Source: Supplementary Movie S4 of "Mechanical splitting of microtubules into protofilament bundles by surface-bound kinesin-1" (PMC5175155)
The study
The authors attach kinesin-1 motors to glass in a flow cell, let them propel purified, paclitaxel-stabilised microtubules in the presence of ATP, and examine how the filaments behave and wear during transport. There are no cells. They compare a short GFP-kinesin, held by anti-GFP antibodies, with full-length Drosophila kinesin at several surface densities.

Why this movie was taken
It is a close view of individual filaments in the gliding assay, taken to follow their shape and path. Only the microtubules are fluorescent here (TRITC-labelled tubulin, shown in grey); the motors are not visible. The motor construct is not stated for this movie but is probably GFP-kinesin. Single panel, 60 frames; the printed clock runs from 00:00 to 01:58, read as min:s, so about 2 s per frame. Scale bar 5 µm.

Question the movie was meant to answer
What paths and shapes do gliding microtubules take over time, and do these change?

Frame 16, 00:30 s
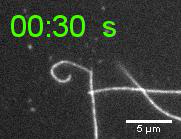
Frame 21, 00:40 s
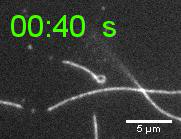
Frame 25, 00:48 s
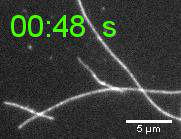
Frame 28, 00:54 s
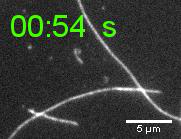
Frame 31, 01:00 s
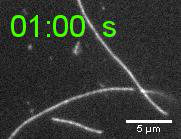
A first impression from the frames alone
The front makes a U-turn, separates from its parent and glides back alongside it the opposite way. Seen: at frame 22 the body points straight ahead while the loop lies to one side and a faint stub crosses it. At frame 24 the body is extra bright, at frame 25 a thin segment extends behind its tail, and at frame 26 the two are apart and moving oppositely. Established: kinesin moves a filament according to its polarity, so a front turned by about 180 degrees should glide backward. Normally the body would follow the tip through such a turn, but here the rear went straight. Inference: the remaining protofilaments at the step may have kept going forward while the looped bundle pulled back, so opposing motor teams would tear the lattice. A tight loop would thus become a self-made tug of war.

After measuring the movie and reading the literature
Curled microtubule front snaps off and glides backward
In one filament, a thin, dimmer strip leading a gliding microtubule curls into a tight loop and comes off as the rest slides straight on, as the authors already say of this movie, and a matching strip is then carried back the other way.

First, the limits. This is one event on one filament. The link between the looped front and the backward-gliding piece passes through a frame (24) in which the piece is hidden, and its cause could not be tested except by looking for slowing of the body, which was not found.

A microtubule gliding on kinesin has a front that is dimmer than its body. In frames 16-19 the front carries about 0.6 of the body's intensity over about 3 µm, as expected for a bundle of protofilaments rather than a closed tube. In frames 19-21 it curls into a ring about 1 µm across at the brightness step. In frame 22 the body no longer follows the curl. It slides straight ahead, leaving a hook on one side and a faint stub on the other. The stub is well above background (71-82 against 41 ± 2).

In frame 24 most of the body is brighter by about one front's worth. In frame 25 a thin segment protrudes behind the tail. From frame 26 it is separate and glides up-left at about 0.3 µm/s while the body goes down-right. Its length (25 px) and intensity (about 245) match the former front (27-31 px, about 270). It is therefore probably the front, and its reversed travel is what kinesin would do with a filament turned round. Against this, the stub vanishes in frame 24, the tip then advances at least 1.7 µm in 2 s, too fast for gliding, and a third small piece stays at the hook site. The front may have swung, recoiled and broken in more than one place.

The proposed tug of war is weaker. The protruding end can be the body itself, so 'remaining protofilaments' are not needed. The body keeps its speed (0.43-0.50 µm/s), though a large motor team could hide a load. A simpler account, also inferred, is that the curved bundle turns more sharply than the stiff tube can follow and the joint fails.

The source paper covers most of this. It says of this movie that the curved leading bundle steers the microtubule until it breaks off, after which the microtubule straightens. It reports bundles as about half as bright, mobile and slower, and blames speed mismatch for the break-off. The last row of Fig. S5 shows a similar loop left behind a straightening microtubule, and Movie S2 a curled front parting from its rear (by eye). AFM later showed leading-end splitting (PMC5522458).

What remains is the backward glide beside the parent in this one event, a detail that follows from known motor polarity. Faster imaging with polarity-marked filaments would decide the mechanism.

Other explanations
1. Internal tug of war tears the lattice. The one available test came out against it: the body tail did not slow (0.43, 0.45, 0.47, 0.50 µm/s into frames 21-24; 0.41-0.54 into 18-20). A large motor team might hide the load, so it is not excluded. For: the paper itself invokes mismatched motor pulling. About 0.15 as an added contribution.
2. 'Remaining protofilaments at the step kept going forward.' Not needed: the bright body (about 40 px from its tail, frames 20-21) is long enough to be the protruding end in frame 22, and its overlay on the horizontal MT advances in 23-25. Its own tip intensity cannot be separated from the hook and the horizontal MT. About 0.1.
3. New leading-end split at a motor cluster (the paper's Fig. 5), giving the hook remnant and the back-gliding piece. For: stub, hook and third piece at one site. Against: the dim front existed beforehand and accounts for the material. About 0.2; overlaps with the best explanation.
4. Independent filament landing from solution. For: a neighbour does land in frames 18-23, and there is the fast jump. Against: length and intensity match, and the loop material would be unaccounted for. About 0.1.
5. Bundle peeled from the parent's tail (tail splits are reported in the paper). Against: same-polarity material would glide forward. About 0.05.
6. Spliced or repeated frames: none found (uniform frame differences).

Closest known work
Nearest: PMC5175155 (source, opened). It reports the break-off of the leading PFB for this very movie and draws a similar case in Fig. S5. What is left as new is only the description of the backward glide beside the parent, in one event.
PMC5522458 (opened, passages): HS-AFM shows protofilaments splitting from the tapered leading end of gliding MTs and moving separately and more slowly; bending by an obstacle or velocity mismatch is proposed. Differs: single protofilaments, no loop or self-crossing.
PMC9719553 (opened, passages): over 95% of breaks in gliding MTs follow tip pinning with strong bending; high curvature alone rarely breaks them. Differs: no leading bundle.
PMC13159159 (opened, passages): MTs tethered at one end and buckled by kinesin break at high curvature; looping is seen. Differs: tethered end.

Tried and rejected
- Mass balance before and after: background offset and compression halos shift the result by thousands of counts, so it neither supports nor refutes; line intensities were used instead.
- Slowing of the body as a tug-of-war sign: none.
- Locating the body's leading tip after frame 23: it overlaps the horizontal MT; only a rough overlay extent is possible.
- Continuous tracking of the front tip through frames 22-25: not possible.
- Searches for U-turn or hairpin reversal and internal tug of war: nothing closer.

